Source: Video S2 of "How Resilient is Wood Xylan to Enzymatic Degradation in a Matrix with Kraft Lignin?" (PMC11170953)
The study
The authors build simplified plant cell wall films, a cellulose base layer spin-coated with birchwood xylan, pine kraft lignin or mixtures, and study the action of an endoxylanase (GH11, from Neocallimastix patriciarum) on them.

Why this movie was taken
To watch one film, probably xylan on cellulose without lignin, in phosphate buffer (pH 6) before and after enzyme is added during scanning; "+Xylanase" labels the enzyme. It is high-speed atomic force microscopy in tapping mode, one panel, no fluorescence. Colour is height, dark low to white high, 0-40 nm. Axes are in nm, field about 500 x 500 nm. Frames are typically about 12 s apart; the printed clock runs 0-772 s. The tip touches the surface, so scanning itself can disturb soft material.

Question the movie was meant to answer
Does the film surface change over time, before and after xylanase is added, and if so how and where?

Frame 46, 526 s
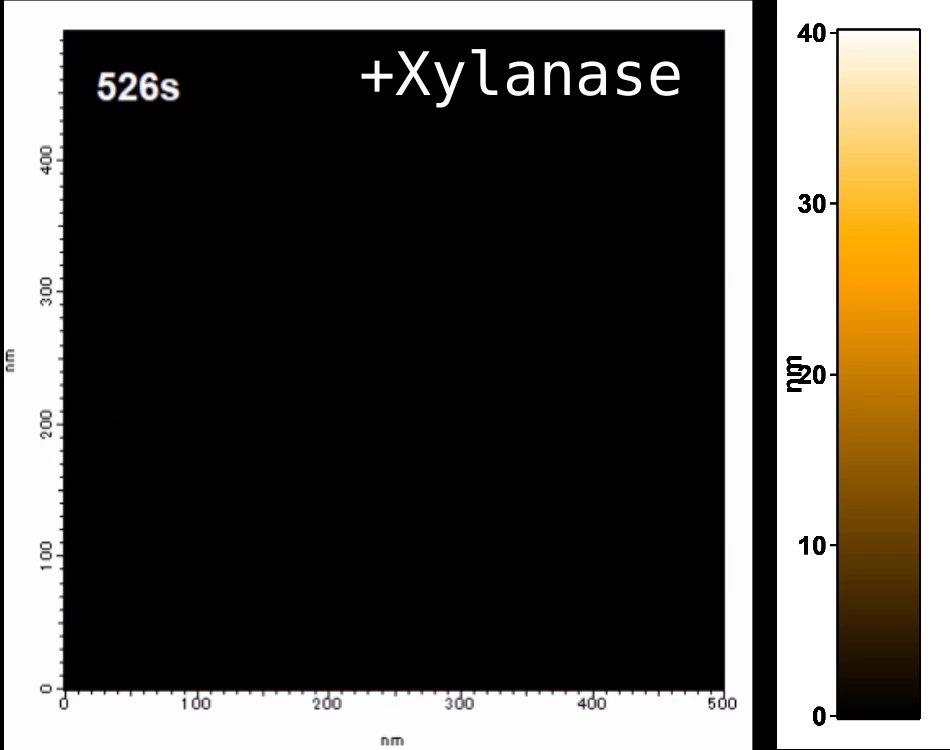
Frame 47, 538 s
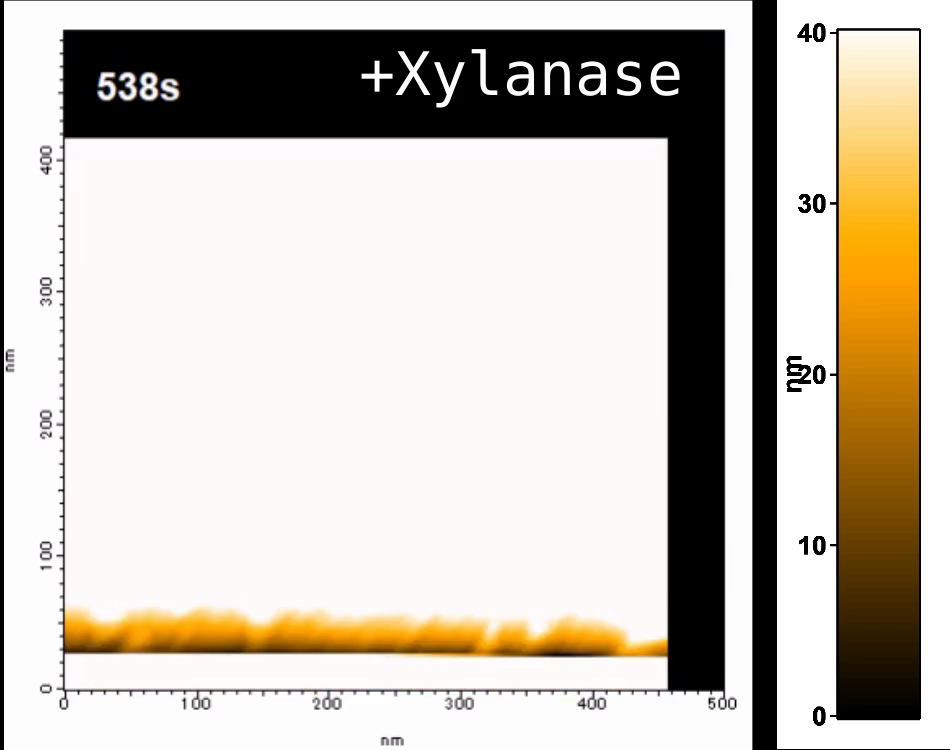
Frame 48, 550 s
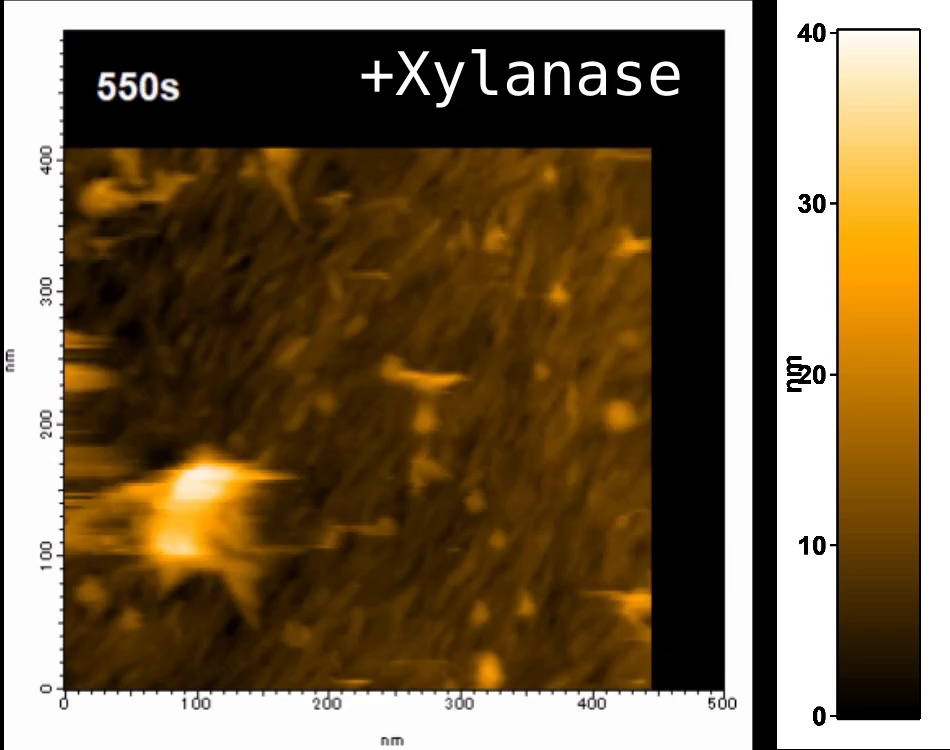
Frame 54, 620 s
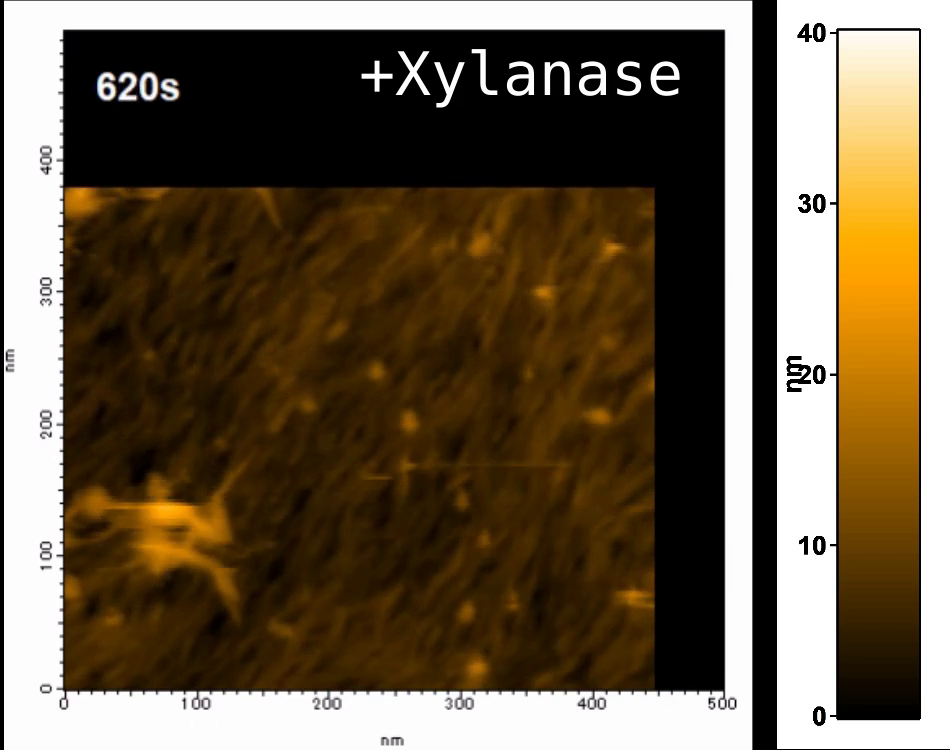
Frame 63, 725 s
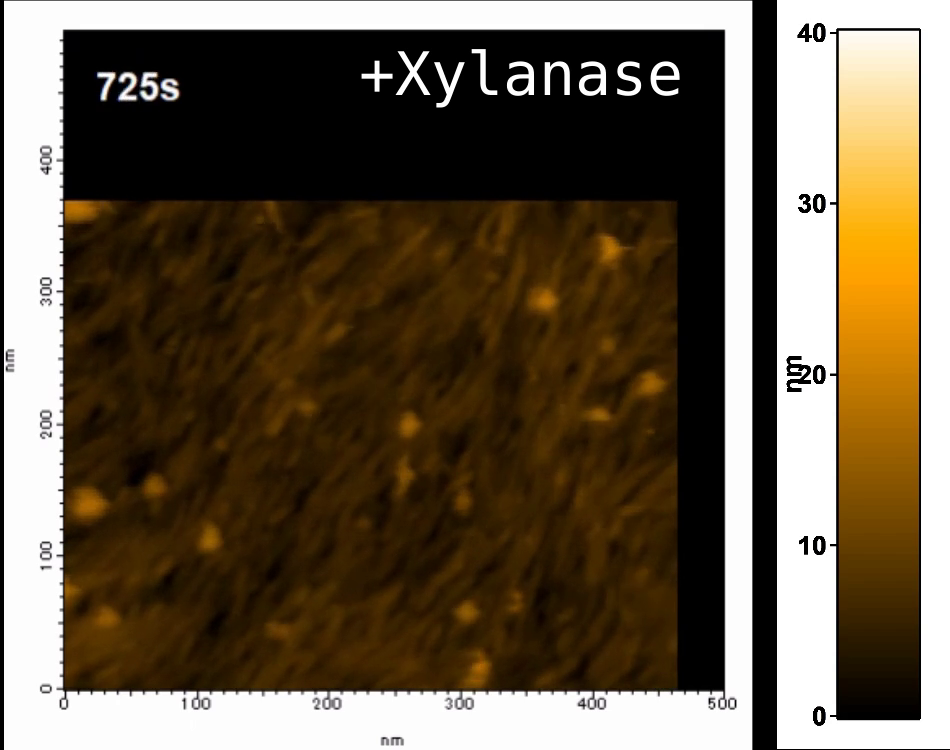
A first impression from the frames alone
Losses after xylanase follow an order: strand, clump, then long-stable particles. Seen: the wavy strand broke by 561 s, the clump failed from about 597 to 690 s, and three widely spaced round particles disappeared between 690 and 725 s after staying in place for most of the movie. One of the three was the particle that had held the central clump's bar. Inference: the order runs from open to compact material, as expected if enzyme access to packed xylan sets the pace, and some particles may be dense xylan rather than cellulose or lignin. The late grouping of particle losses is hard to explain by steady tip wear, though a stepwise rise in tip force could remove several at once.

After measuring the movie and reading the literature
Round particles also vanish before the enzyme
Three round particles do disappear late in the enzyme phase, but two similar round bodies disappeared just as suddenly before any enzyme was added, so the order of loss is better explained by the scanning tip pulling loosened material off than by how tightly the xylan is packed.

A xylan film in buffer is a soft network on a firm cellulose mat, and the tapping tip both images it and pulls at it. The first reader saw losses after xylanase in the order strand, clump, then three long-stable round particles, and inferred that packing sets the pace of enzyme access.

The test that matters came out against the inference. Round bodies also vanish with no enzyme. One, about 5 nm high and attached to a strand, was stable from 94 to 398 s; its strand went at 363-374 s and the body itself was gone at 409 s. Another, 9 nm high, bared as the network tore at about 211 s, was gone at 281 s. That is two losses in about 245 s before the label against three in 222 s after it. The reader named such losses as a refutation.

The late events themselves are real. Particle b falls from 8.6 to 2.6 nm between 690 and 702 s, and a and c fall to about 1 nm between 714 and 725 s; all three sites stay bare. They are 3 of 18 tracked sites. One more faded slowly and 14 remained, including three uncovered by the clump's collapse. The clump fell mainly at 608-632 s and the last strand broke by 561 s.

The order also began without enzyme: 93% of raised material in the strand box, 60% of the bar and 41% of the clump area were gone before the label. All five lost bodies went within a frame and without fading, as in detachment rather than digestion.

Some measurements cut the other way. No force step shows at 690-725 s in roughness or survivor size. The late grouping is mildly unlikely by chance (p = 0.048, picked after the fact). R14's slow fading could be digestion, the clump's loss rate did rise after the label, and 0 of 36 particles were lost in the lignin film with xylanase.

Seen: sudden loss of whole particles before and after enzyme. Untested: what the particles are, and the cause. The best reading is tip removal of loosened bodies, with possible enzyme help. The authors warn of tip effects, and tip removal of firmly bound objects is published. The claim covers one field in one movie. A side point is that at least 10 round particles seen after enzyme were already present before it, so in this field they were not all formed by degradation. Tracking with inactive enzyme at recorded amplitude would settle it.

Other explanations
1. Compact xylan particles digested last, access-limited (reader): about 8%. For: R14 fades slowly; PMC11898079 shows GH11 xylanase degrading xylan assemblies in steps. Against: similar bodies vanish without enzyme (2 before, 3 after); 0 of the 3 thinned first (slopes -0.57, +0.63, -0.27 nm per 100 s); 14 of 18 survive; bare cellulose has round features too.
2. Enzyme cuts xylan tethers, then the tip lifts particles: about 12%. For: a and b carried xylan; losses come 210-250 s after the label. Against: P1 and P2 went the same way without enzyme.
3. Step in tapping force at 690-725 s: about 4%. For: two losses in one frame; R8 dip at 678 s. Against: flat roughness and survivor size; amplitude data not available.
4. Registration or display artefact: about 1%. Against: frames 57-67 correlate 0.86-0.97 with the reference; sites stay empty 5-7 frames.

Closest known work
Nearest: PMC11170953 (source, opened): same movie, xylan removed after enzyme, tip caveat stated. Differs: no per-particle account found.
PMC11898079 (opened): GH11 xylanase shrinks xylan assemblies on AP-mica, apparently stepwise; stable without enzyme; tip distortion considered. Differs: no cellulose film; resistance of single chains tied to adhesion, not compactness.
PMC7496922 (opened): HS-AFM scanning pulls streptavidin off biotin in one event, site then empty. Differs: material, no enzyme.
Left as new: only that individual round bodies on this xylan film detach whole both before and after enzyme. Other search hits were not opened.

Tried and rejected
My first draft said no tracked particle was lost before the label. That was wrong: those 18 sites had been chosen from late frames, so could not show early loss. Choosing sites before the label (4 cohorts, 20-27 detections each, overlapping) gave 6 flagged losses; by patch, 2 are round bodies (P1, P2) and 4 are pieces of xylan network or a neighbour of c. The earlier chance figures based on zero early losses are withdrawn. Apparent particle d is at the moving image edge and is back at 772 s, so not counted. Survival measure control: it finds the loss of a and c in the main movie; b lies outside that crop.

